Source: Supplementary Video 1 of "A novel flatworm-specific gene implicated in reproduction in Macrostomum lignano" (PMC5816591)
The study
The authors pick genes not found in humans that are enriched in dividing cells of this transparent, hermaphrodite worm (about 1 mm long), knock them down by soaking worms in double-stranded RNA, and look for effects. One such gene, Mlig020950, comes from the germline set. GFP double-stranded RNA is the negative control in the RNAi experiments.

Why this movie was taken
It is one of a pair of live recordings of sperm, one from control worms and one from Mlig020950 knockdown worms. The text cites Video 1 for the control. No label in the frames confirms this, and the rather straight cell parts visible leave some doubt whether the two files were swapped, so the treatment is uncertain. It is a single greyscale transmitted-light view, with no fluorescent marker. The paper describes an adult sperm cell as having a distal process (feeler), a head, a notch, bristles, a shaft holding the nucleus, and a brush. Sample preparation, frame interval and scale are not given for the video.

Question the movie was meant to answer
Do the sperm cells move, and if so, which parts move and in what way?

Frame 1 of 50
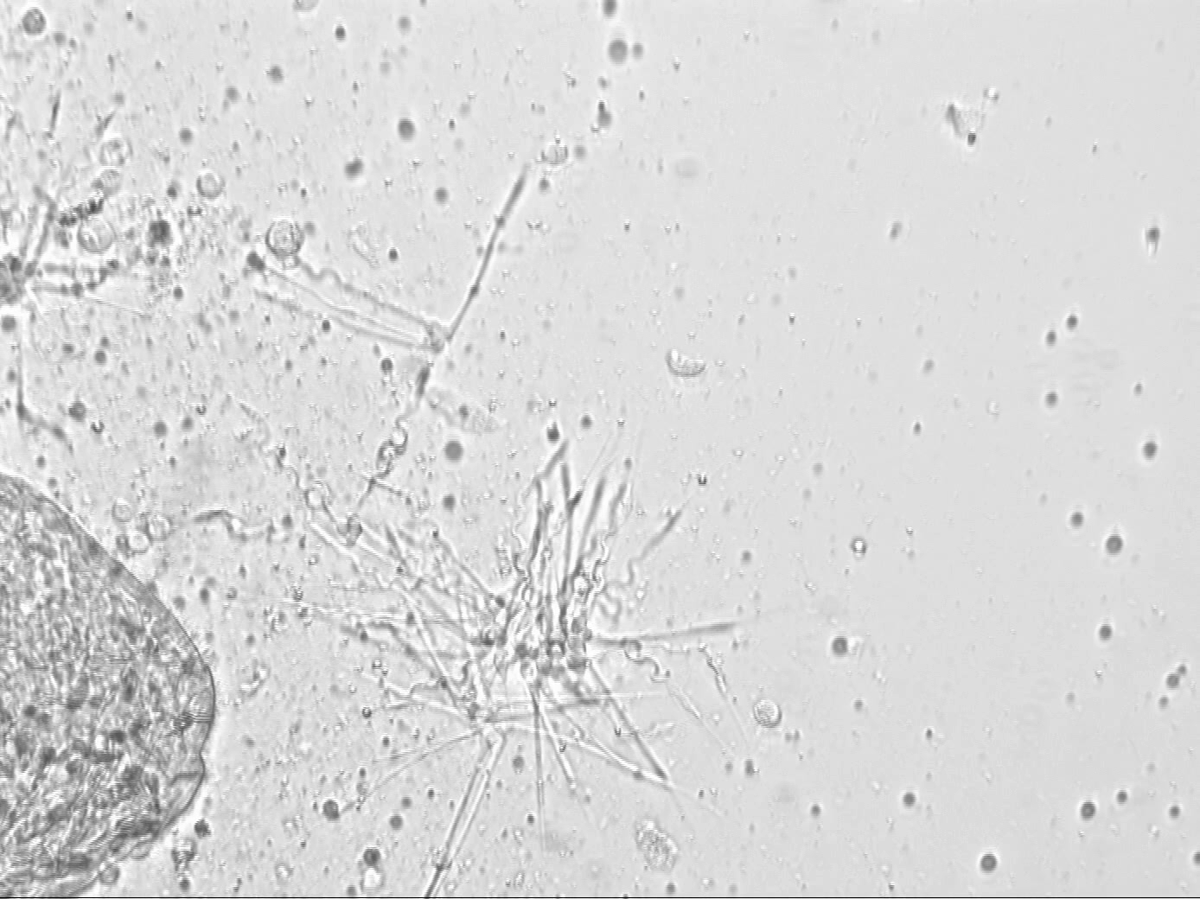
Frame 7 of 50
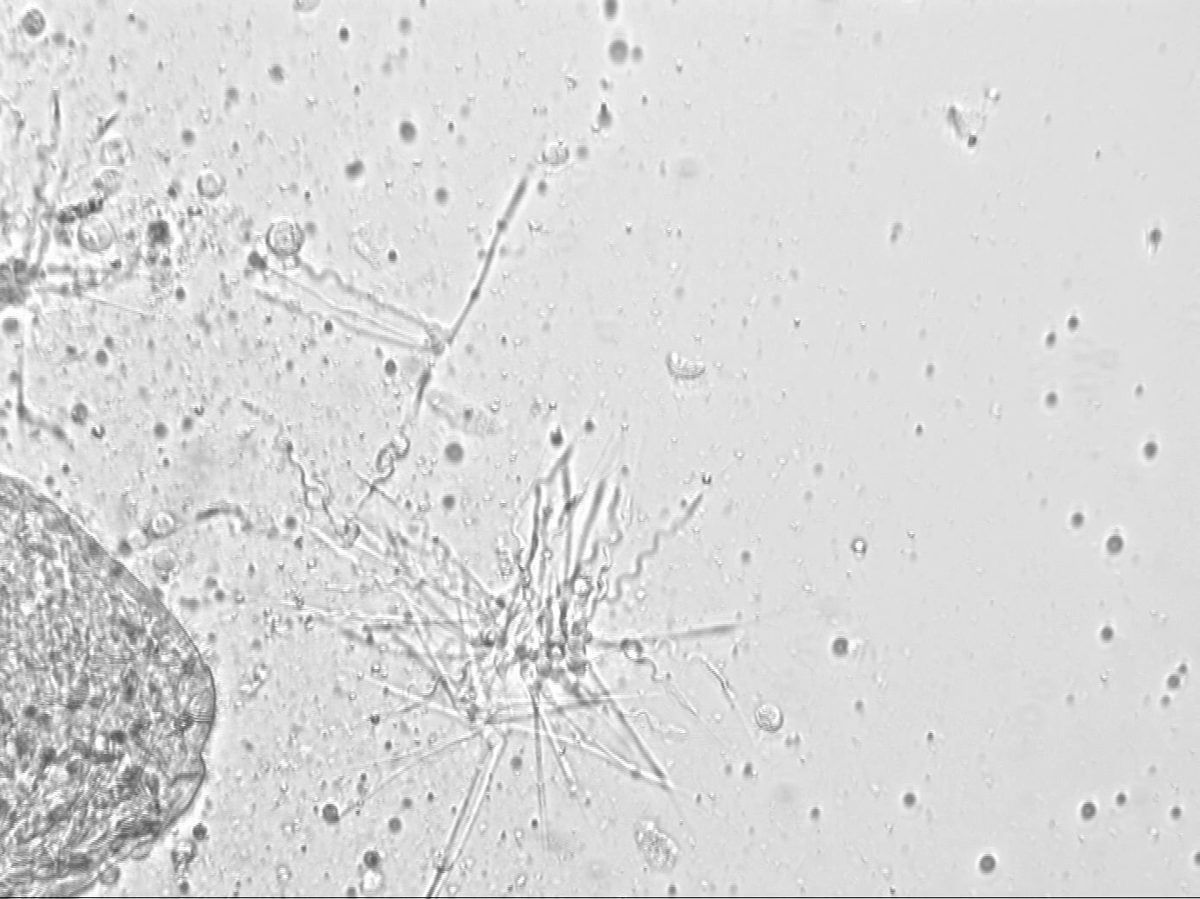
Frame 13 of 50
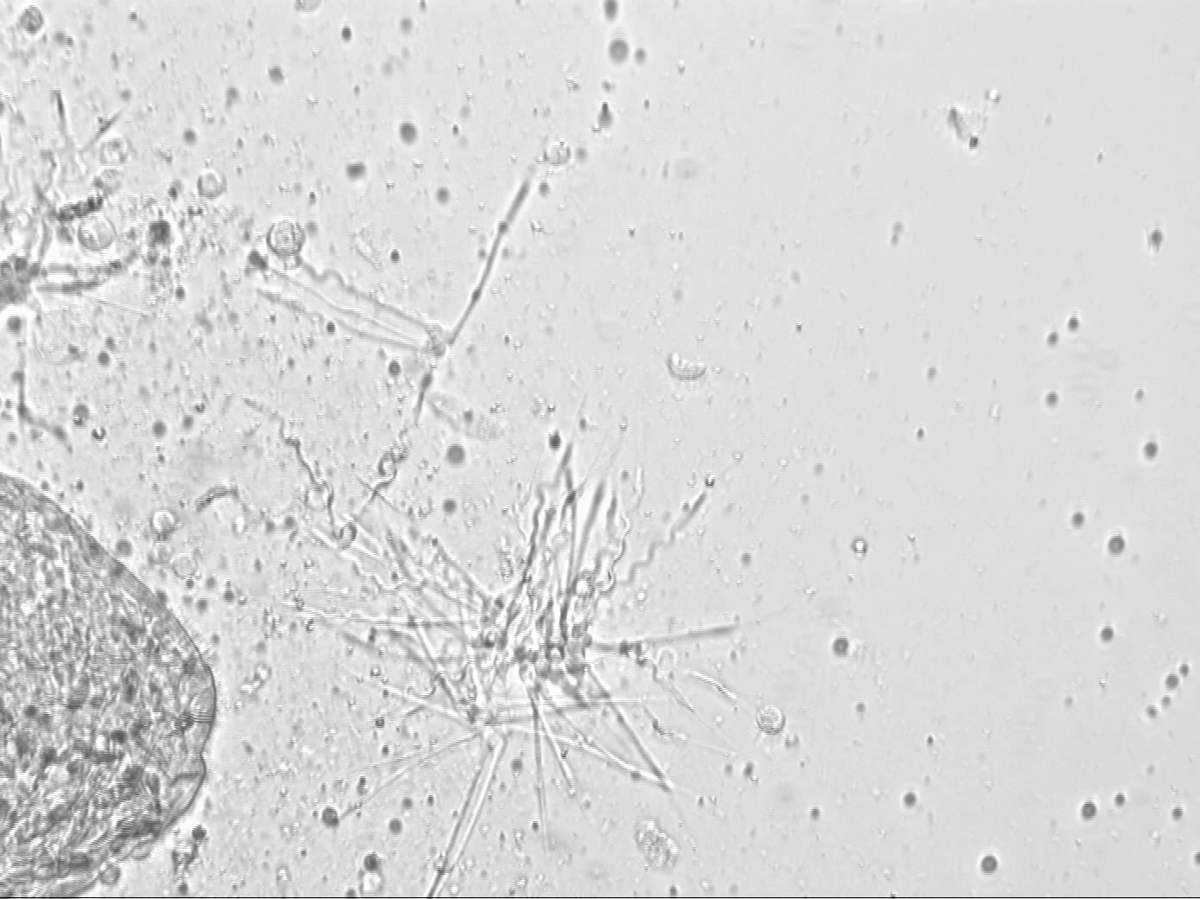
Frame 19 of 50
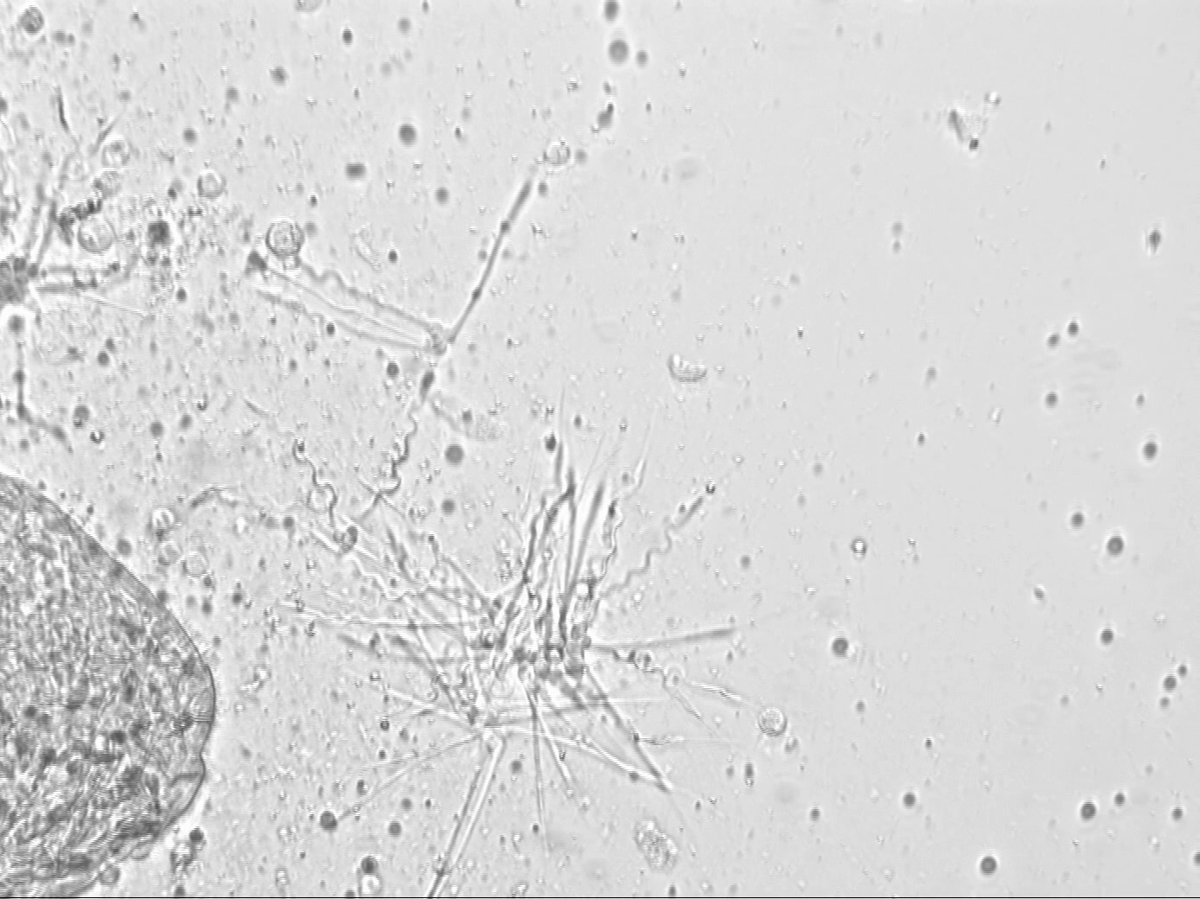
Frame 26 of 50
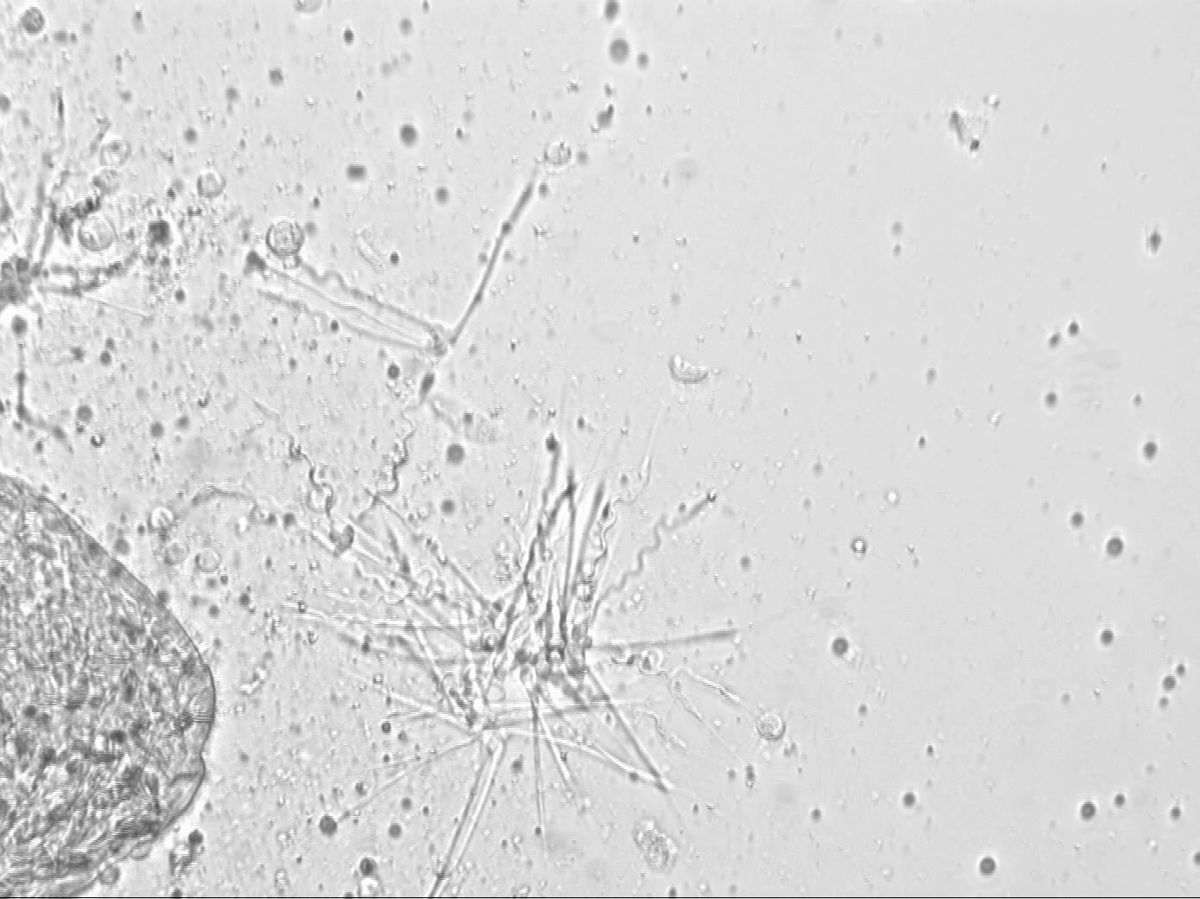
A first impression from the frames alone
Link-like coils open into a wave train that reaches the junction, then coils gather again: possible exchange between twist and coiling. Seen: the strand starts with compact, ring-like loops beside a smooth stretch. From about frame 17 the loops open and small bends occupy the smooth stretch up to the junction. By about frame 40 tight coils are back midway along. Inference: self-crossing loops that turn into an extended wavy form are what a twisted elastic rod does when twist or tension changes, so the cell may regulate torsion and not only planar bending. Microtubule twisting is a guess, and changing tension at the ends is an alternative.

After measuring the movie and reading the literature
Coiled worm sperm open and re-bend while undulating
One thread-like flatworm sperm part that starts bunched into ring-like outlines stretches into a wavy line and then partly bunches again as its ends move apart and together, which ordinary undulation or pulling can explain; the movie cannot show whether the cell twists.

What cannot be tested comes first: one unlabelled plane gives no twist, handedness or writhe, and I could not establish even one true self-crossing. The torsion reading is therefore open but unsupported.

What is seen, in one strand over one slow cycle, is a real shape change. Two ring-like outlines (frames 1-12) flatten, an extended wave is present in 19-30, and close bends partly return in 36-47. The 'smooth' stretch was already bent in frame 1 and poorly focused in 7-14. The strand's ends move apart and together: 106, 121, then 109 px from junction to crossing rod, and 161, 170, then 163 px using a second anchor. Spread varies oppositely to span, at -0.68 or a weaker -0.43 depending on the measure.

I then tested whether bends travel. Early movement away from the junction (5-7 px in 9 frames) almost vanishes when positions are taken relative to the moving ends, so opening looks mainly like stretching or carriage. Frames 18-32 give no consistent travel. In 34-50, while the strand is bunched again, bends do shift 5-6 px per 9 frames away from the junction. The same method on a clear case, neighbour A, finds about 1 px per frame from head towards clump after frame 17. My earlier statement of the opposite direction was wrong. A's head appears free, and its bends are lower when it is longer (-0.68), though a cruder amplitude measure disagreed (+0.36), and early frames showed no travel in two of three windows.

By eye, 2 of 3 neighbours go from loop to wave; the third stays tangled. In Video 2, 12 of 15 patches hold their shape, but a fairly straight rod in the main movie scores poorly too, so that comparison is weak. The rigid, hooked cells of Video 2 resemble the knockdown figures, so swapped files look unlikely (inference).

The most economical account is undulation with large bends, with pulling at the ends a serious contributor, especially during opening. Overlap of two strands or out-of-plane bending may make the rings. Cause is not shown: bending may move the ends, or the ends may open the bends.

The paper already reports undulating control sperm and cites this movie; PMC8802240 mentions the same motion inside the antrum. Torsion waves in human sperm and loop changes in stretched fibres are analogies. What is left is an undescribed detail of one strand, of low interest.

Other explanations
1. End-to-end pulling opens and closes the coils: about 40% as main or contributing cause (not exclusive). For: span and spread vary oppositely, and early bend movement largely vanishes in end-to-end coordinates. Against as the only cause: A changes with an apparently free head, and bends shift within the target in 34-50 after span correction. No force was measured.
2. Two overlapping strands giving false links: about 25%, can coexist. For: blurred second segments changing side, eye-shaped outlines. Against: ring contour looks continuous in frames 1-7. Parity test undecided.
3. Rolling of a helix through focus: about 15% as contributor. For: sharp side alternates. Against: rolling alone would not change span.
4. Cell-controlled exchange of twist and coiling: about 5%. For: opening under extension is compatible. Against: nothing measured requires it. Writhe and rotation untestable here.
5. Pure drift or focus artefact: under 3%.

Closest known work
Nearest: PMC5816591 (source; passages and Figs 1-5 viewed): same movie, undulation reported. Left over: one strand's ring-like outlines opening and partly returning with span, undescribed there.
PMC8802240 (opened): undulating movement of sperm body in the antrum, citing Willems et al. 2009 (not opened); no coil opening in passages read.
PMC8249298 (opened): 3D torsion waves in human sperm, near-planar sea urchin beat; flagellate and holographic.
PMC4812244 (opened): clamped passive helical fibres change loop number in force-extension; not cells.
PMC2795745 (opened): M. lignano sperm form, wavy feeler; no motion in passages read.
PMC4107727, PMC9740662 (opened): searched words gave nothing useful.
PMC12286601 (search only): plectonemes in cyanobacterial filaments.

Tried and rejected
Single-path tracing of the target jumps between branches. Hole counts missed visible rings, so no negative value. Ridge-count parity undecided. Lag of span against extent: most negative at -4 to -6 frames, one cycle, no causal order claimed. Fourier phase in A picked the crop length. My first reading of wave direction in A (clump to head) was reversed by a check. Whole-movie activity comparison confounded. Shape-stability comparison between movies is also confounded: a fairly straight rod in the main movie scores 0.64-0.71, as low as some mobile strands, while a bead scores 0.92-0.95. First drift script failed.

